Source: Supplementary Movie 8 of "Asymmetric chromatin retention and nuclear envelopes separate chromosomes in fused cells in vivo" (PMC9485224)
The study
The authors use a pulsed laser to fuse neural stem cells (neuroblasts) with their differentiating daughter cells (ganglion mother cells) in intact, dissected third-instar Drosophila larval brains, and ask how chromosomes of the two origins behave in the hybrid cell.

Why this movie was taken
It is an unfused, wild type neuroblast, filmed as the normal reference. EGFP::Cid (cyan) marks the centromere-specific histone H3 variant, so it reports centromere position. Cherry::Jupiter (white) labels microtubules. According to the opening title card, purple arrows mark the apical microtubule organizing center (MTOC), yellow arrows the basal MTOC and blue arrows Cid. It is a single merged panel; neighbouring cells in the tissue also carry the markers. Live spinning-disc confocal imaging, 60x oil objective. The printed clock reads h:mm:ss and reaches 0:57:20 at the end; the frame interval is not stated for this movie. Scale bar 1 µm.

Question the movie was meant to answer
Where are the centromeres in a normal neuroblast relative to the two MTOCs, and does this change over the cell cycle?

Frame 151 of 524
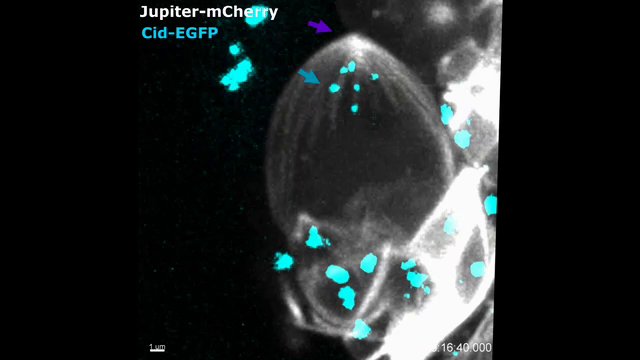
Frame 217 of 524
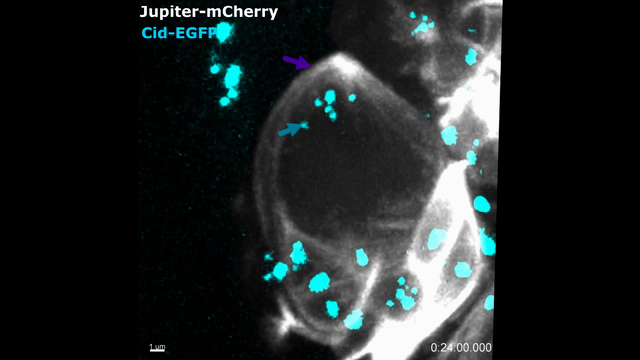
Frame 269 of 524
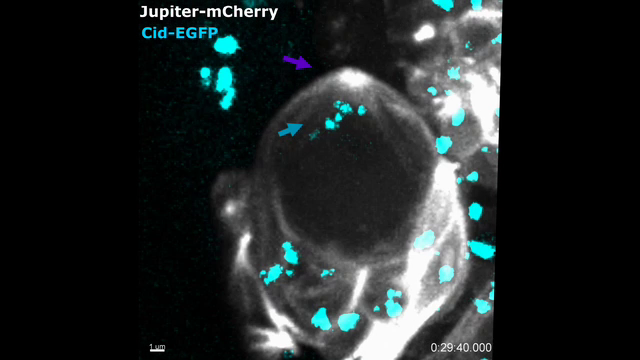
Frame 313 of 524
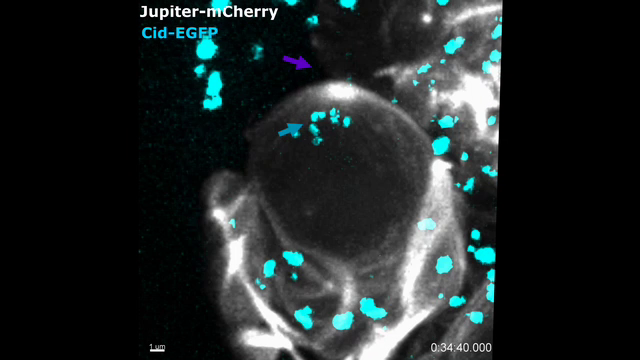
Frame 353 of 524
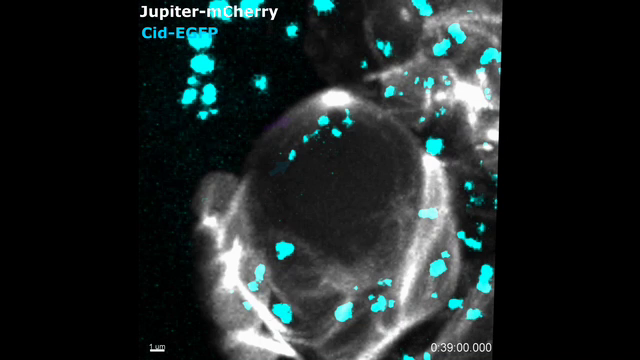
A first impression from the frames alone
Centromeres stay in an apical cap for over 20 minutes of interphase while constantly reshuffling. Seen: Cid foci regroup from panel to panel, from a cluster to scattered foci to a row tracing the apical nuclear border at 0:39:00. They stay mostly 2–5 µm from the apical MTOC while the cell changes from a pointed to a domed outline. Known: anaphase leaves a Rabl-like arrangement. Inference: local mobility without dispersal suggests active retention, perhaps microtubules acting through the envelope, as well as inheritance. A stem cell could use this to keep its own chromosomes polarized.

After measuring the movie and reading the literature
Fly stem-cell centromeres stay near apical microtubule organizer
In one filmed fly neural stem cell the centromeres stay in a loose group about 3 micrometres from the apical microtubule centre for 22 minutes while jostling slightly, which the source paper already plots and already ties to that centre's activity.

Not tested first: nobody here removed LINC proteins or ablated the MTOC in mid-interphase, and the movie has no depth or envelope marker. What physically links centromeres to the apical microtubule organizing center (MTOC) is unknown from these data.

What is seen: in 1 of 1 neuroblast measured, centromeres stay beneath the apical MTOC for 22 minutes. Across 368 Cid detections the median distance is 3.3 um and 82% lie at 2-5 um, while the MTOC itself moves about 4.5 um. One focus near the basal border at frames 248-263 is probably a daughter-cell centromere in the projection. A second wild type cell, 1 of 1 opened, shows the cap from telophase through about 29 minutes of the next interphase (Movie 9). The paper plots five wild type cells.

The 'constant reshuffling' is weaker. Pair distances change with an SD of 0.39 um over 20 s and 0.67 um over 3 min, but neighbouring cells' foci give 0.30 and 0.51 um, and the configuration change levels off within about five minutes. Regrouping is visible, such as the line at 0:39:00, but it is confined motion in thresholded images.

Cause: continuity from anaphase fits Rabl inheritance. Microtubule dependence is supported by perturbations, not by the mobility the reader relied on. In 1 of 1 cnb RNAi cell the centromeres leave the faded MTOC's side of a still dark nucleus, and in 1 of 1 colcemid cell they leave the apical pole. Against: the wild type-cnb RNAi difference in apical distance is significant at 0 min but not at 6 min, and the colcemid cell loses its nuclear contrast during the experiment, so envelope opening may contribute.

I also withdraw part of an earlier reading. I had suggested that the group stays compact until the nuclear compartment is lost. The colcemid cell does scatter late (radius of gyration up to 3.1 um), but the second half of the movie shows the centromeres regrouping near the cell centre, to 1.05-1.5 um by the end, and cnb RNAi spread is mixed. Only the order 'moves, then scatters' in one cell remains, at 0.12.

The source paper already reports the main result. Fig. 4 is titled for it and very likely shows this cell. The text gives colcemid and cnb RNAi, Fig. 6c addresses microtubule entry, Fig. 7e draws the model, and the Discussion names LINC, Rabl and biased chromatid segregation. What is left as new is a rough mobility number from one cell.

Verdict: real and already published; low interest.

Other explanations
1) Passive Rabl inheritance alone. For: cap continuous from anaphase (Movie 9, 1 cell). Against: displaced in 1 of 1 colcemid and 1 of 1 cnb RNAi cell, and in the paper's cnb RNAi group at 0 min. About 12% as a full account.
2) Microtubules orient or place the whole nucleus and the centromere group rides along (a version of the best explanation). For: in colcemid the group moves from top to right side with Rg 1.4-1.9 um up to 13.5 min. Against: that Rg is already above Movie 8's 1.2-1.5; it later scatters to 3.1 and then REGROUPS to 1.05-1.5 um near the cell centre at about 32-35 min, so compactness does not track the nuclear compartment; in cnb RNAi the foci are a row at frames 68-74, spread at 86 and compact at 90; authors saw no envelope rotation. About 15%.
3) Apparent reshuffling is mostly noise or depth projection. For: neighbouring foci give about three-quarters of the change. Against: visible regrouping at frames 336-354. About 40% for the 20-s component.
4) The cap is an artefact. Against: second cell with other markers, five cells in Fig. 4h. Below 3%.

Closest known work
PMC9485224 (source, opened): nearest; same cell type, markers, claim and perturbations. Left as new: only a rough number for rearrangement inside the cap in one cell.
PMC11092853 (opened): human RPE1 centromeres move within one group without mixing from prophase to G1; same idea of confined motion, no single-pole cap or MTOC test.
PMC8564616 (opened for passages): Drosophila germline stem cells, centromere and microtubule asymmetry around mitosis; not an interphase cap.
PMC13510849 (not opened; abstract): Dictyostelium centromere cluster linked through the envelope to the interphase centrosome; other organism.

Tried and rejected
Constant reshuffling as a distinct behaviour: only about 1.3 times neighbouring-cell foci, plateau within about 5 min.
Compactness independent of the MTOC until envelope loss: the second half of Movie 10, not viewed before, goes against it. Rg 2.2-3.1 um at 14-18.5 min (only 3-5 foci found), 1.2-1.8 at about 21-24.5 min, 1.7-2.7 at about 25-31 min, 1.05-1.5 at about 31.5-35 min (hand-placed windows; minutes extrapolated from 20 file frames per minute). Movie 11 gives mixed spread.
Rigid in-plane rotation of the Movie 8 cap: best fit lowers mismatch only 0.58 to 0.52 um at 180 s; uninformative, as a best fit always lowers it.
Persistent basal centromeres: one brief focus at the basal border.
Jupiter contrast as an envelope test: it disappears in Movie 8 at about 46-47 min as the spindle forms, so it detects opening, but drug-released Jupiter could also lower it.
Movie 9 automatic counts were unreliable; visual only.

